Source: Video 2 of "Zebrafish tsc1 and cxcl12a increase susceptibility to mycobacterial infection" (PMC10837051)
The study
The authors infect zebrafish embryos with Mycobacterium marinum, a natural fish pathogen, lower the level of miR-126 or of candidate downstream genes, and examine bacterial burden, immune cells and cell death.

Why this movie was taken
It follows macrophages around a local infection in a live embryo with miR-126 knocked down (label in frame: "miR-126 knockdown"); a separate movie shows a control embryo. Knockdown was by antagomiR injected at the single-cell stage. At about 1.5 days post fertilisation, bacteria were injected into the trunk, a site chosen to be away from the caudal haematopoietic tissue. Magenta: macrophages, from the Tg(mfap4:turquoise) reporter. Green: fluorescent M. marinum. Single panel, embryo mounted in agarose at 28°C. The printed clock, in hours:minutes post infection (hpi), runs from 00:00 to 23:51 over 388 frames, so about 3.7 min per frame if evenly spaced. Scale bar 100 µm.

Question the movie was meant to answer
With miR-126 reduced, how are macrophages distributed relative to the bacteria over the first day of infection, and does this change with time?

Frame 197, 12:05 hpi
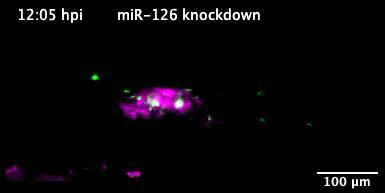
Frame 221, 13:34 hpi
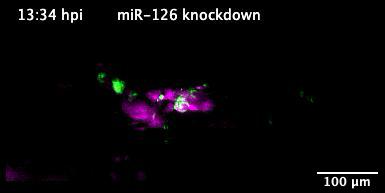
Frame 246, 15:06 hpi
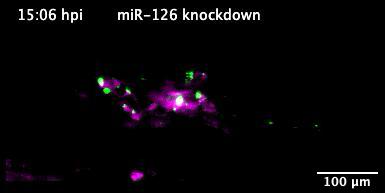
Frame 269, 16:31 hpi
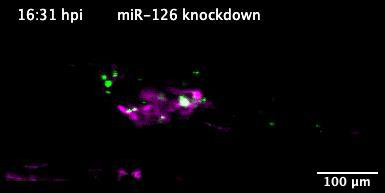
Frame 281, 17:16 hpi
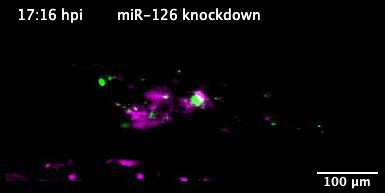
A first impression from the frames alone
Long neglect of the separate cluster ends just after bacteria from the main aggregate reach it. Seen in frames: macrophages only brush this cluster for over 13 hours. A bacterial mass from the aggregate arrives close by at about 13:22, with a small reporter-positive piece ahead of it, and reporter persists at the cluster from about 13:40 to 16:23. Inference: arriving infected cells, or bacteria already handled by macrophages, may carry the recruiting signal that the original cluster lacked. Bacterial presence alone would then be a weak cue compared with infected or dying host cells. Cluster size also rises on arrival, so a dose threshold is an alternative.

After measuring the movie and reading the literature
Late macrophage takeover of a small bacterial cluster
In one infected fish embryo, a small group of bacteria beside the main infection had almost no bright macrophage next to it for 13.5 hours, until bacteria moved over from the main infection, followed minutes later by macrophages that stayed almost three hours; what caused this was not tested.

The tests that the cause would need, a carrier marker, a death or chemokine reporter and many satellites, cannot be run on this movie, so the cause is untested. What can be seen is one event in one embryo.

A small bacterial cluster lies beside the main lesion. For 13.5 hours almost no bright macrophage reporter is next to it, apart from short visits at about 6:00-6:50 hpi. From frame 223 (13:41) to 267 (16:24) reporter is beside or over it in nearly every frame at moderate thresholds; by 268 most is gone. Two blurred frames precede the onset, but reporter elsewhere is unchanged and the new signal lasts. The observation holds for 1 of 1 satellite.

A bacterial mass leaves the lesion edge at about frames 209-214 with a faint reporter-positive patch ahead of it. It parks near the cluster at 218; bright reporter follows at 223. So the first reader's order, bacteria and then macrophages, is right at this event, by about 18 minutes. The leading piece has reporter around it well above isolated bacteria, but the main mass at 218-222 has little. My preferred account, that a macrophage brought the bacteria, is therefore only half supported. An unmarked carrier or later recruitment could give the same picture. Over the first 300 frames reporter changes lead green changes slightly, yet only 4 of 8 reporter episodes come with a clear rise in green.

Once macrophages leave, the cluster stays about two to three times larger in the disc for an hour with no reporter. Added bacteria did not hold macrophages there. A dose effect on arrival is not excluded: the cluster was of similar size in the first three hours with almost no visitors, but fewer macrophages were in the area then.

In the control movie, 1 of 1 satellite is also engaged late, after about 16 hours without reporter at the cut-off. There macrophages touch it at about frame 345 and green rises at about 362, with a bacteria-bearing cell approaching from 347. Lateness repeats without knockdown; the order does not.

'Neglect' may be only apparent: early motion and splitting of the cluster would fit bacteria inside unmarked cells.

The paper pools macrophage area over a large box and shows no satellite timing in Figs 7, 8 or 10 or in passages read. Macrophage-borne spread and recruitment by infected macrophages are published. This is a modest single instance of known behaviour.

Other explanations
1) Reader's idea, arriving infected or dying host material is the recruiting cue (0.2). FOR: in 1 of 1 V2 onset, bacteria near at 218, bright reporter at 223; infected macrophages recruit monocytes through Ccl2. AGAINST: reporter-positive patch already ahead at 205; 0 of 1 in V1; after 267 green in the disc stays 63-118 px (30-35 before) for 17 frames, about an hour, with no reporter. Untested: no cue or death reporter.
2) Local bacterial dose (0.1). FOR: cluster plus parked mass (about 32 + 67 px) is larger than the cluster alone just before onset. AGAINST: a similar 65-110 px in frames 1-50 drew almost no reporter; large cluster unattended after 267. Early macrophage supply was lower and area is not number, so not excluded.
3) Cluster or mass already inside unmarked or dim phagocytes such as neutrophils (0.15). FOR: motion and splitting at 43-56; weak ring on moving mass; neutrophils present at such lesions (Fig 7B). AGAINST: no neutrophil channel; untested.
4) Chance or drift together: cluster x 71 -> 97 px (0.05).
5) Focus or codec artefact: not supported for onset.

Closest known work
Nearest, opened: PMC4348563: M. marinum leaves a local infection in single infected macrophages within 24 h and seeds distal foci. Same: macrophage-borne spread. Different: here over tens of um to a cluster already holding bacteria. PMC5610147, opened: infected resident macrophages make Ccl2, recruit monocytes and pass bacteria on; close to the reader's mechanism; no satellites. PMC12893048 and PMC4509513, opened: newcomers engulf dying infected macrophages. PMC524251: listing only. Left as new: only the timing at one nearby cluster.

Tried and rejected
Against my own reading: green near before bright reporter at the event; weak reporter ring on the main mass at 218-222; 4 of 8 episodes without green rise. Withdrawn: that the cluster's reporter rise after frame 98-113 shows uptake (broader control overlaps); that V1 was left alone for about 20 h (about 16 h by count); that the cluster was largest in the first three hours of the whole movie (it exceeds this after 247 and after 370); that a dose threshold fails. Focus jump as cause: not supported. Green near the cluster in 11-42, 49-54, 110-113, 194-196 without lasting engagement: mostly probably its own pieces, not a fair null. First V1 track locked on the text label and was discarded. A ring control failed on array shape in a check and was redone in a check. Tracker identity is uncertain after about frame 285. Fish-level replication, carrier identity and cue cannot be tested here.

